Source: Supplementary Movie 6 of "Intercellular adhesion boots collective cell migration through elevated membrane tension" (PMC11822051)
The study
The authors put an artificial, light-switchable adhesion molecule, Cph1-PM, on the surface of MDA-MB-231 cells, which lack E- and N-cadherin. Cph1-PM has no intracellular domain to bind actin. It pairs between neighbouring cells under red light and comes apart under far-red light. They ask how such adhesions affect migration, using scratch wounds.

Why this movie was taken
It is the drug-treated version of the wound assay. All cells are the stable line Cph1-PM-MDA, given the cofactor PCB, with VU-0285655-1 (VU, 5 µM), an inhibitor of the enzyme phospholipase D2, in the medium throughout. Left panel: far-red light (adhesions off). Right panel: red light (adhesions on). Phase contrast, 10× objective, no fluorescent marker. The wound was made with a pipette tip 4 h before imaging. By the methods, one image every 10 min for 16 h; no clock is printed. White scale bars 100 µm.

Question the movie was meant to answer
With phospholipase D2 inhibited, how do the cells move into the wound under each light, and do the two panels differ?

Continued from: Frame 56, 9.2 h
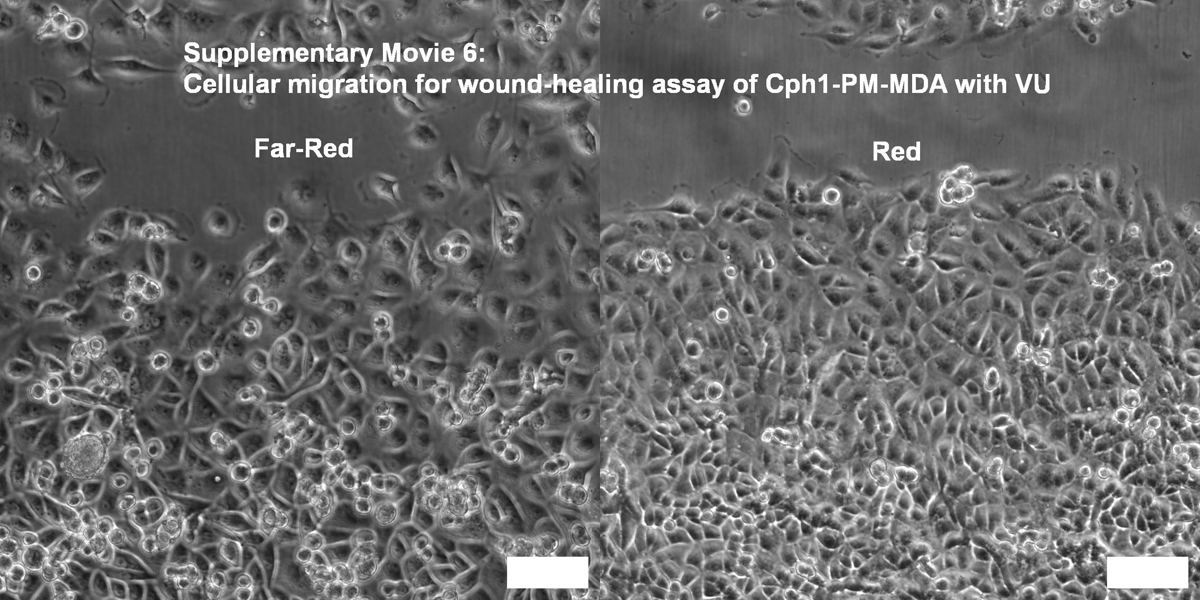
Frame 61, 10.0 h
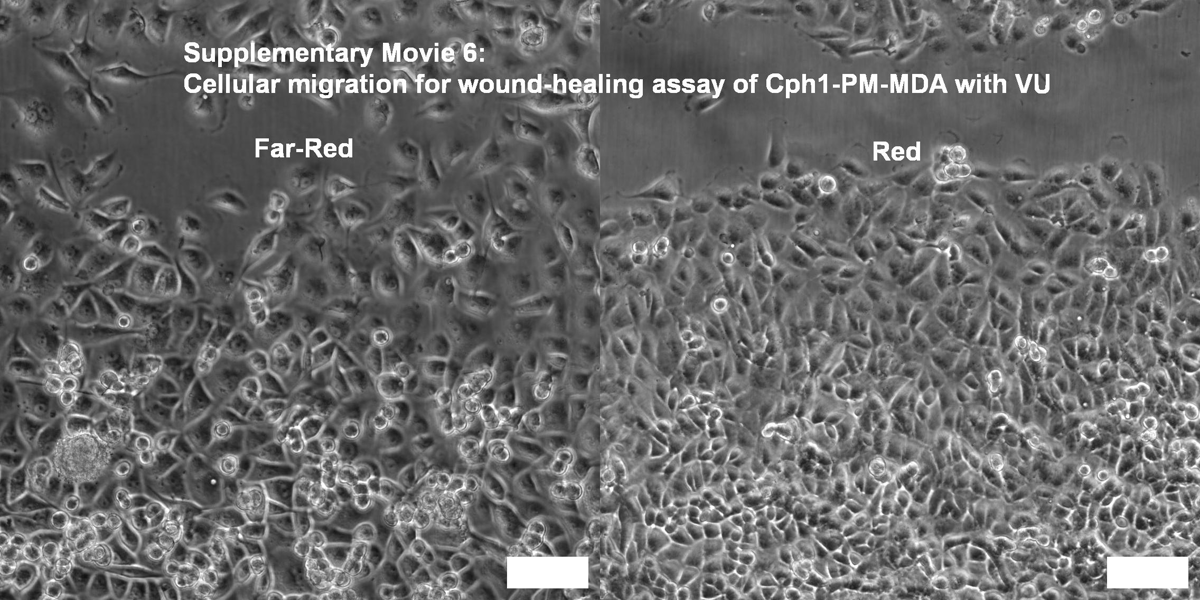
Under far-red light, proliferation and migration both fill space. Two adjoining round bodies left from a loosened clump show a clear boundary by 9.7 h and flatten into broad neighbouring cells by 10.0 h, either daughters regripping the substrate or clumped cells reattaching. A rounded front cell becomes a pair by 9.7 h, probably another division. Deeper, one rounded cell turns rough by 9.5 h and then settles into two bodies by 9.8 h, again as if blebbing during division. Beside it, another breaks into a rough, granular string by 9.8 h; blebbing late in division is at least as likely as death. The giant cell widens and loses its bright rim while staying granular and undivided: swelling during death probably, or partial respreading. A front cell elongates along the gap and advances about 20 to 25 µm.

Under red, the front gains roughly 10 to 20 µm, while cells deep in the sheet move only a few micrometres, so movement still fades away from the free edge. The detached cell drifts while round, then re-forms a lamellipodium by 9.8 h and stretches into a spindle with a clear front. It is therefore a live, crawling cell that left the sheet, not a loosened one floating by. Behind the front, a rounded cell becomes a pair by 9.8 h, probably a division.

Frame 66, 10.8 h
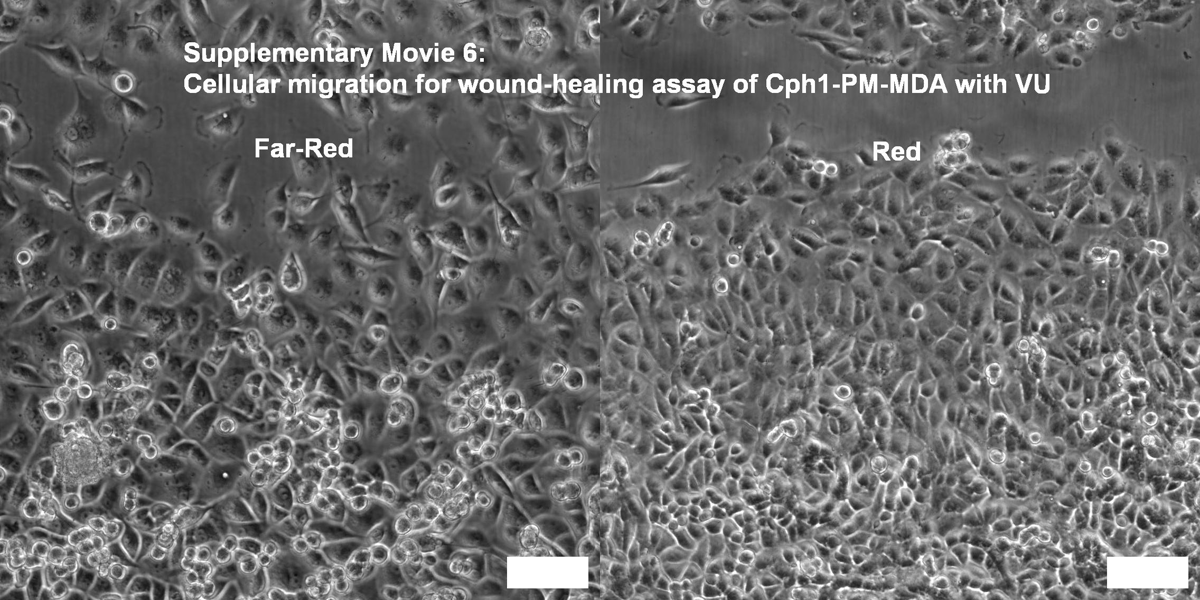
Cells under far-red now join the two wound borders by individual crawling while the continuous edge hardly moves. A broad cell from the opposite border crawls about 40 to 50 µm into the gap and, by 10.8 h, appears linked by thin processes to cells from the main edge, adding a loose bridge to the flank where cells from both borders already mingle. Contact is not proof of adhesion, as Cph1 should be unpaired. Several front cells stop spreading: one rounds by 10.3 h and turns irregular and lobed by 10.8 h, either blebbing or dividing, while a neighbour draws up into a teardrop. Rounded cells keep accumulating deeper, and the giant cell stays granular and undivided, favouring death.

Under red, a round front cell becomes a pair by 10.3 h, probably a division, and remains at the edge. The front gains about 15 µm, while deep cells barely move, so the gradient persists. A second edge cell stretches into a spindle ahead of the sheet, nearly or fully separated, while the first detached cell keeps crawling along the gap; any Cph1 coupling therefore leaves room for individual escape.

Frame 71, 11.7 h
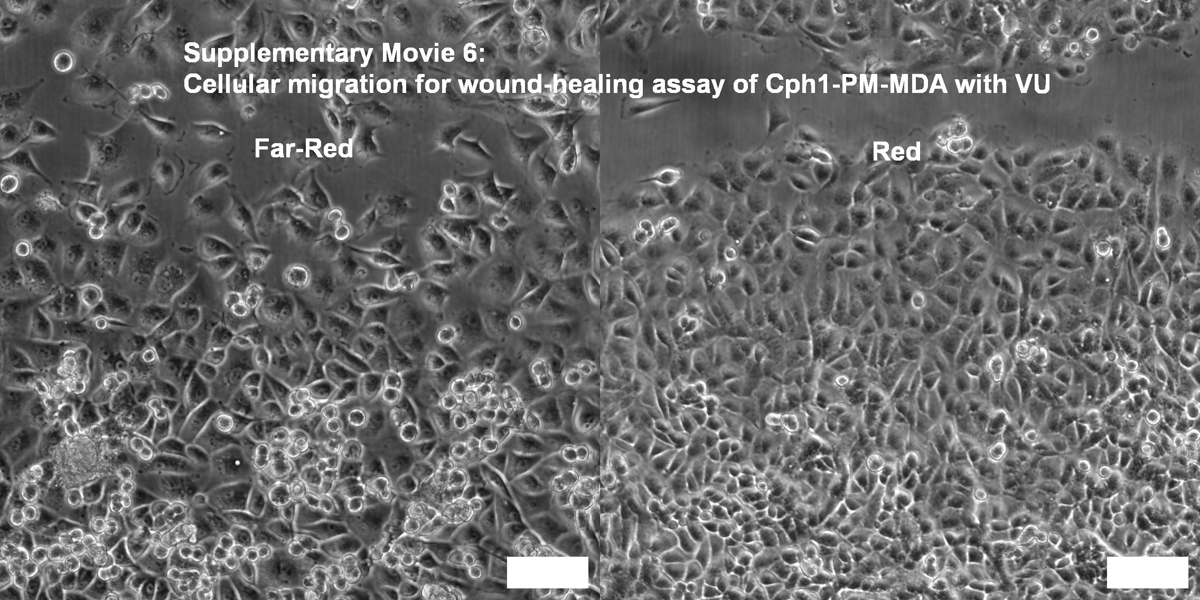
Many far-red cells are now dividing as well as crawling, so both proliferation and individual migration are filling the wound. The teardrop cell becomes a smooth sphere by 11.0 h and stays round, as in mitosis. Another front cell rounds by 11.3 h and is a pair by 11.7 h; a rounded cell in the gap probably also splits by 11.5 h. The lobed front cell resolves into two round, adjoining bodies by 11.0 h, so division with blebbing fits better than death. Cells from both borders now mingle, leaving open spaces between them. Deeper, chains of rounded cells gather into a compact clump by 11.3 h; with Cph1 unpaired, other adhesion molecules or passive carriage probably explain this. The giant cell stays granular.

Under red, the front gains about 10 to 20 µm, cells behind it less and the deepest almost nothing. The earlier daughters flatten back into the edge. The leading spindle shortens and rounds up as the sheet draws near, so its apparent escape gains little ground.

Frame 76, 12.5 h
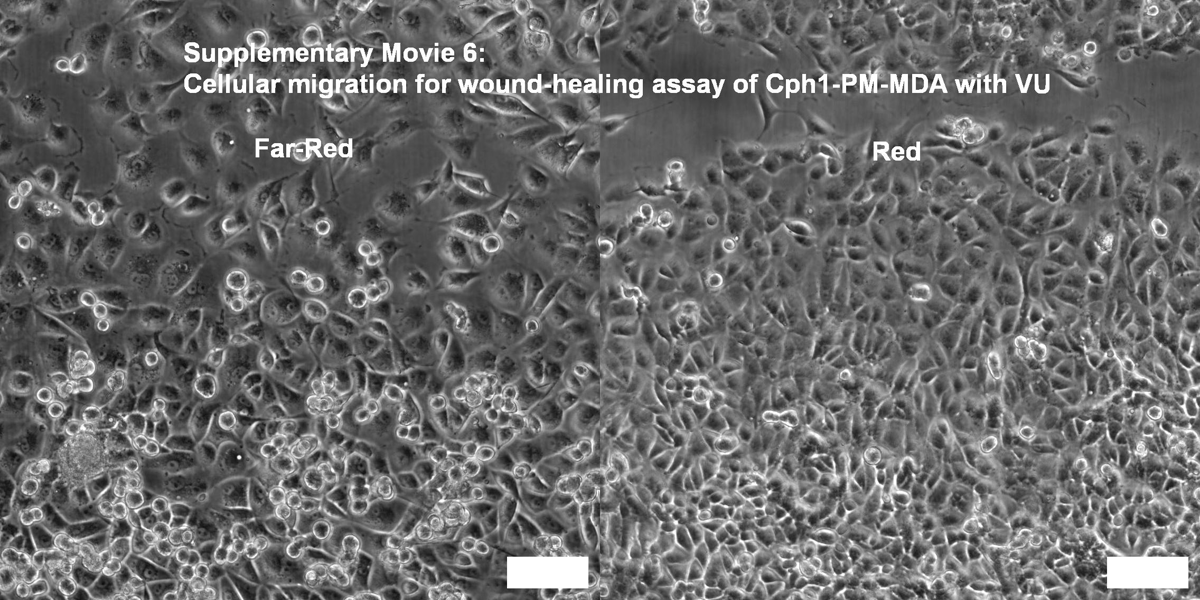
Mitosis is completing in many far-red cells, so Cph1-off cells with phospholipase D2 inhibited keep adding to the population while they crawl. The front sphere that formed around 11.0 h elongates by 12.2 h and is a clear pair by 12.3 h, confirming division after roughly an hour round. A sphere in the gap splits similarly by 12.2 h, and deeper in the sheet a spread cell rounds up within one interval by 12.5 h, perhaps entering mitosis. The compact clump loosens while a smaller one tightens beside it, so these contacts are labile and fit weak adhesion better than stable junctions. Cells from both borders stay mingled with gaps between them.

Under red, the front gains about 10 to 15 µm and deeper cells about 5 µm or less, a weaker but persistent gradient. The edge reaches the rounded former leader, which becomes a smooth pair by 12.0 h, turns rough and is two bodies again by 12.5 h: probably a division, with the same late blebbing seen under far-red. A second edge cell extends a long branched process into the gap, and a sphere behind the front probably divides by 12.5 h. Another red-lit sphere turns rough at 12.5 h.

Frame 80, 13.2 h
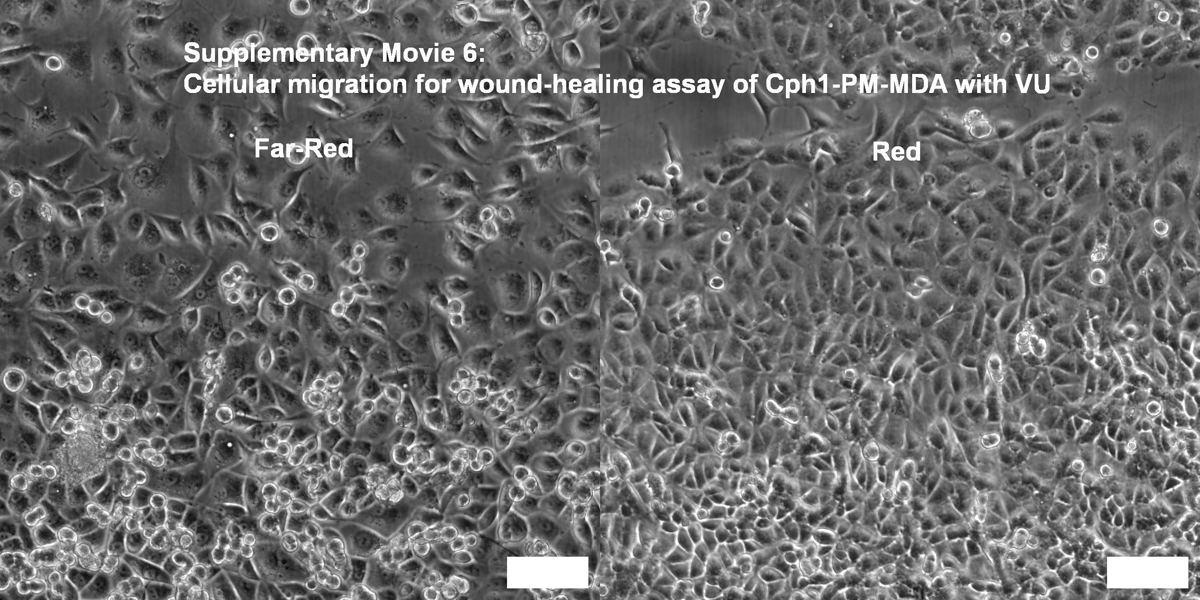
Under far-red light, the sheet keeps adding cells, and mitosis there is turbulent. A large sphere behind the front stays round until 12.8 h, narrows into an apparent pair at 13.0 h, then becomes a rough, granular string by 13.2 h. Failed division followed by death is possible, but earlier strings resolved into two daughters, so vigorous blebbing late in division is likelier. Nearer the gap, a cell that rounded by 12.7 h stays spherical, consistent with mitosis. Deeper, a lobed clump travels roughly 80 µm by 13.0 h and merges with a smaller one; its speed fits weakly attached cells being carried or rolling better than coordinated crawling. Open spaces remain between the mingled border cells.

Under red, the two daughters at the edge behave differently: the outer one sends a long process into the gap while the inner one stays round at the front, which gains about 10 to 15 µm. The sphere behind the front is a clear pair by 12.7 h and then flattens, supporting division. Another sphere that roughened at 12.5 h is drawn out into a string at 12.7 h and then contracts into two clumped bodies, so blebbing in division is not confined to far-red. Movement still fades with depth, to about 1 µm farthest from the edge.

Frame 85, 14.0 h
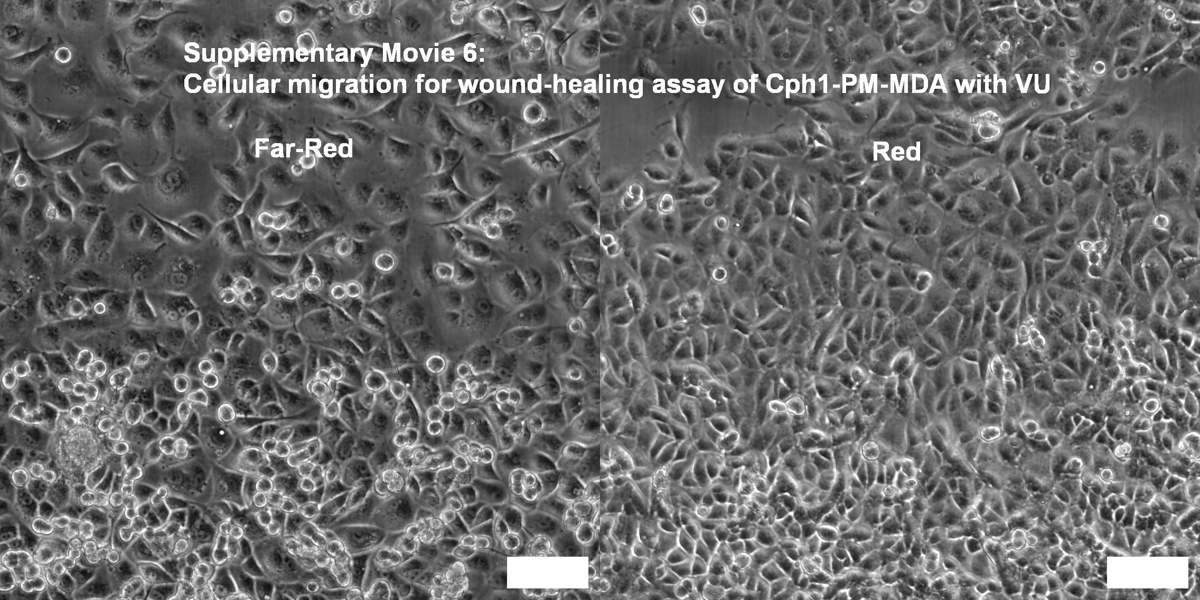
The far-red population keeps dividing. The rough string behind the front re-forms two smooth bodies by about 13.3 to 13.5 h that persist at 14.0 h, as expected if the cortex regains control of a membrane that blebbed late in division. Nearer the gap, the sphere that rounded by 12.7 h becomes a clear pair by 13.3 h, confirming division. A spindle-shaped cell rounds up within one interval by 13.8 h, and another sphere appears by 14.0 h, both perhaps entering mitosis. Elongated cells remain scattered among open spaces, so growing cell number has not yet produced a continuous sheet.

Under red, both daughters at the edge respread and move about 25 µm into the gap, the outer one leading as a spindle, probably by protrusion and pulling, so division supplies two new migrants at the front. A neighbouring pair that blebbed earlier also settles into two round bodies. The front gains roughly 10 to 15 µm, with cells behind moving less and the deepest about 2 µm, a gradient that coupling and relief of crowding would both produce.

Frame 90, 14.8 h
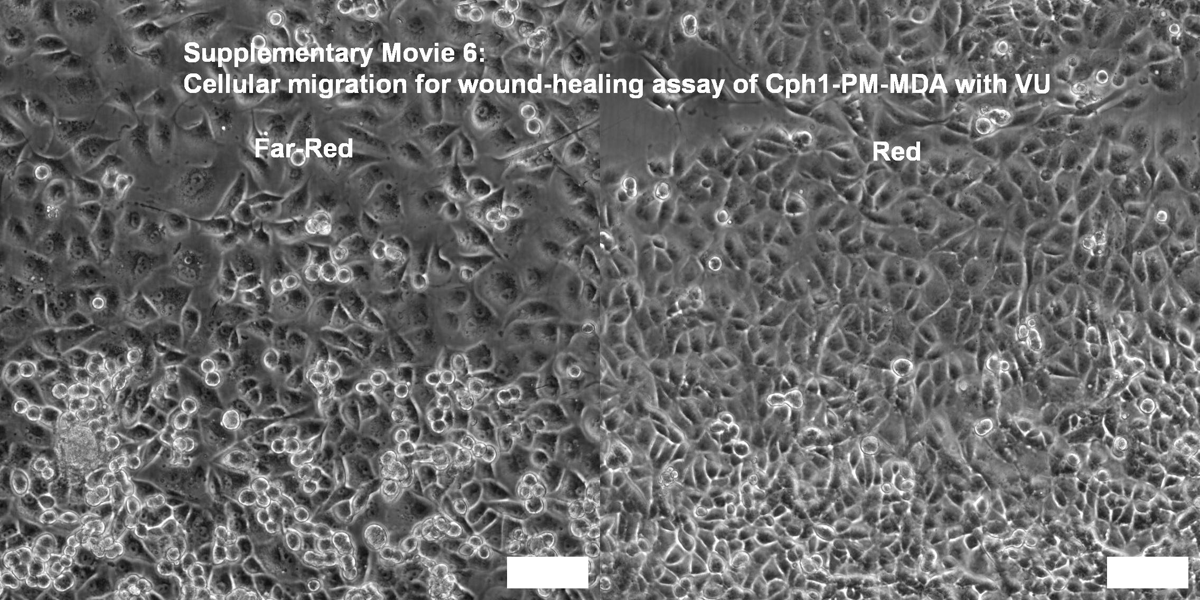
Cells under far-red are still dividing, without yet forming a continuous sheet. A sphere near the opposite border becomes an adjoining pair by about 14.5 h, supporting mitosis. A spread cell in the former gap rounds up within one interval by 14.2 h and is lobed by 14.7 h, either dividing quickly or blebbing. Spindle-shaped cells that were scattered at the front now gather into a loose chain, but contact alone does not show adhesion with Cph1 unpaired. Deeper, round cells draw together around the giant cell, whose visible area shrinks, and a few nearby cells turn rough and granular, perhaps dying; poor attachment and passive carriage remain likely.

Under red, broad cells from the opposite border spread toward the front, so both sides narrow the remaining pockets, with cells already nearly touching between them. Round cells just behind the front advance about 10 to 15 µm, and deeper clusters about 5 to 10 µm. One rounded cell flattens back into the sheet without visibly dividing.

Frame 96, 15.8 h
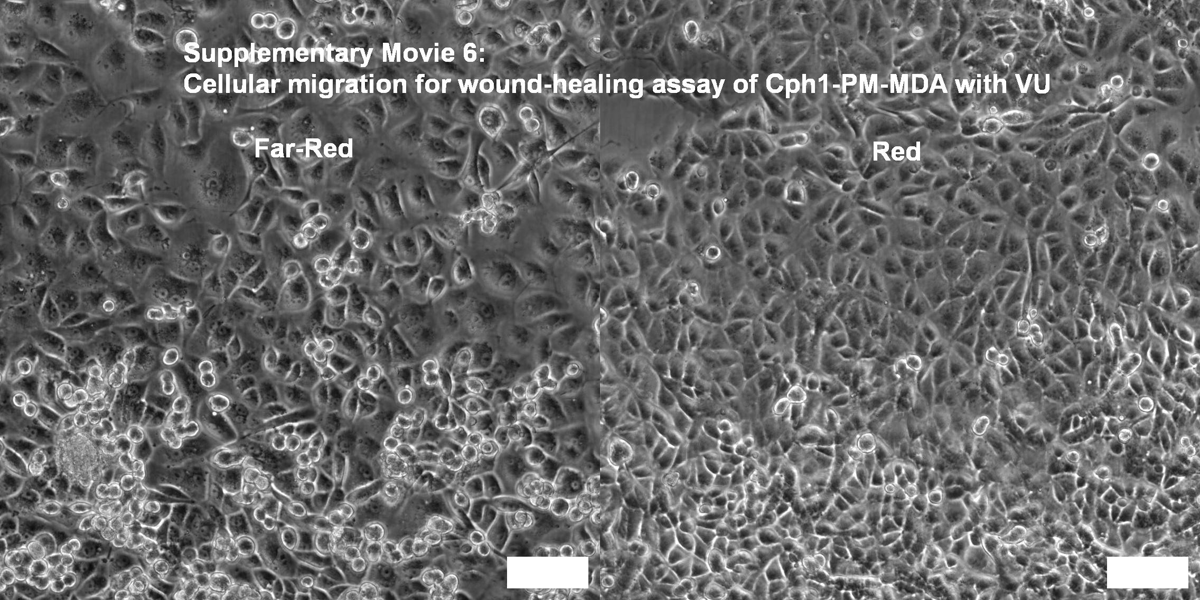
Under red light, cells from both borders have nearly completed a continuous sheet. Broad cells spread into the remaining pockets and leave only small openings at the sides, while round cells behind the former front move only about 5 to 13 µm and deeper ones less, as expected when open space runs out.

Far-red cells meet across the wound but remain loosely and unevenly arranged, with thin or open patches between them, even as a very broad cell flattens into one. Closer to the sheet, a spread cell rounds up within one interval by 15.2 h, elongates by 15.7 h and is a lobed string by 15.8 h. Given the earlier strings that recovered as two bodies, blebbing late in division is likelier than death. A round cluster deeper in turns rough, perhaps dying.

With phospholipase D2 inhibited, both populations still migrate and divide, and little clearly open area is left in either. Red's closure is more even rather than more complete, which could reflect Cph1 coupling, but its denser starting sheet prevents attribution, and without an untreated comparison here the inhibitor's effect cannot be judged.

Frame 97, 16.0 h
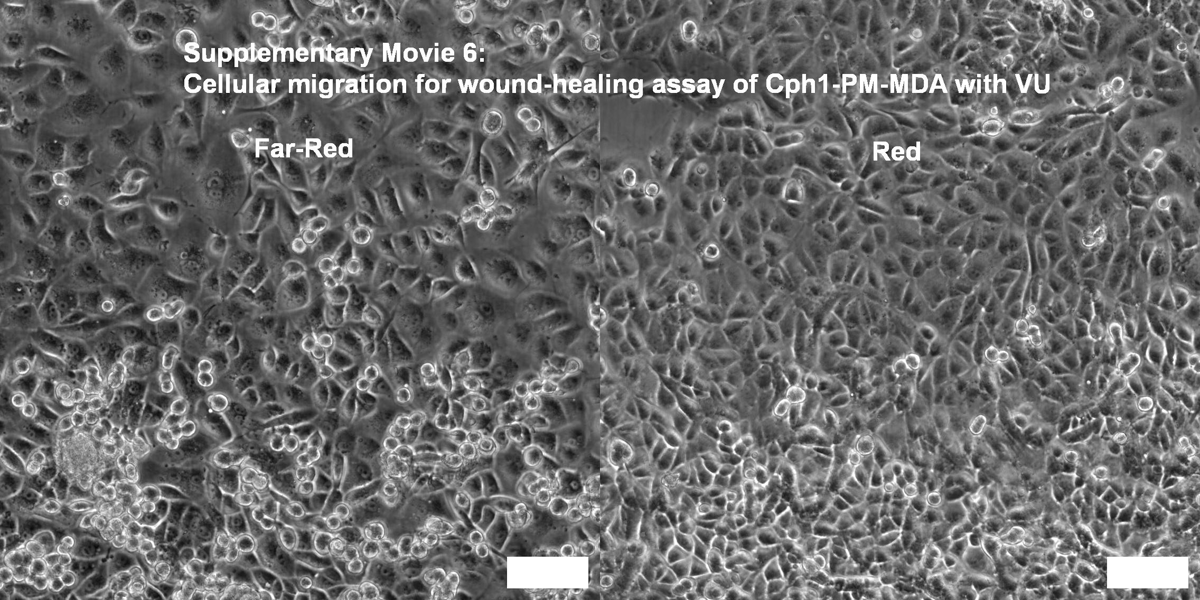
Division, not migration, is the main visible activity in this last ten minutes; neither sheet moves measurably, as expected where little free space remains under red and over so short a time under far-red. The far-red cell that was a lobed string at 15.8 h now resolves into two smooth, adjoining bodies, one already elongated. This supports blebbing late in division over death, probably as the actin cortex reattaches to the membrane and the daughters begin to regrip. A rounded cell nearer the giant cell lengthens and narrows slightly at its middle, probably entering anaphase or cleavage. Beside the giant cell, another round cell becomes irregular and rough, either blebbing or dying, while the giant cell stays granular and undivided, its fate unresolved.

Under red, a sphere near the remaining side opening lengthens and shows a line across it, probably a division. Cells still proliferate with adhesions switched on or off. The red sheet ends more evenly packed, but its denser start still leaves Cph1's contribution unproven.

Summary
MDA-MB-231 cells close the wound by crawling, spreading and dividing. Red light should pair Cph1-PM between neighbours without linking it to actin; far-red should unpair it. Both sheets were advancing by 1.3 h, so phospholipase D2 inhibition, if effective, did not abolish protrusion or crawling. In neutrophils this enzyme relays membrane tension to limit actin assembly (PMC4900667), so continued protrusion is not surprising.

Under far-red, edge cells left the sheet from about 3 h, stalled, turned and often moved along the gap. The continuous edge gained roughly 80 to 95 µm by 5.8 h, then slowed. Cells from both borders mingled along one flank by about 9 h and across more of the gap from 10.8 h, but stayed loosely arranged at 16.0 h. Round cells becoming adjoining pairs showed division from about 4.8 h.

Under red, the front stayed straighter and gained roughly 130 µm by 5.8 h and 230 to 240 µm by 11.7 h. Cells behind it also moved, always less with depth: about 10 µm near the edge against 2 µm more than about 300 µm back (8.3 to 9.2 h). A few edge cells advanced singly; at least one detached and crawled on alone (8.7 to 11.7 h). Both borders nearly formed one sheet by 15.8 h.

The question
The movie answers this partly. With the inhibitor, far-red cells scatter into the wound individually, whereas red cells advance mainly as a connected front (5.8, 9.2 and 13.2 h) and end more evenly packed. The panels therefore differ clearly in pattern, and red's main front leads from about 3 to 4 h. By 16.0 h little clearly open area is left under either light.

The cause is not settled. Red starts denser, and the visible gap differs: far-red's opposite border is already partly in view at 0 h, red's only from about 6 h. There is one field per light and no untreated control in this movie. In the paper's untreated movie of the same line (Supplementary Movie 2), far-red cells also scatter, and the red front also stays connected, gaining about 200 µm by 11.8 h; red again looks denser. The contrast therefore persists with the inhibitor, but single fields cannot isolate Cph1's contribution or measure the drug's effect.

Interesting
Rounded cells accumulate in clumps deep in the far-red sheet, much more than under red (9.2 to 16.0 h). Similar clumps appear in the untreated far-red movie, so the inhibitor is not needed for them. Poor attachment, mitosis or death could each contribute. I am confident of the accumulation, not the cause or its link to light. Replicates at matched density, with phospho-histone H3 and annexin V staining, would test this.

Several probable late-division cells became rough strings or lumps, then resolved into paired bodies, under far-red (5.0, 7.8, 9.5, 13.2 and 15.8 h) and red (12.2 and 12.7 h). Transient blebbing as the cortex loses and regains the membrane is likely; a link to phospholipase D2 is a guess. Membrane and F-actin reporters with and without inhibitor would test it.

Red-lit cells near the former front look broader than the small, packed cells deep behind (9.2 to 16.0 h), suggesting that crowding relief spreads inward only partway. I am fairly sure of the pattern, not the mechanism. Segmenting cell areas at several starting densities, with Cph1-negative cells under red, would separate crowding from adhesion.

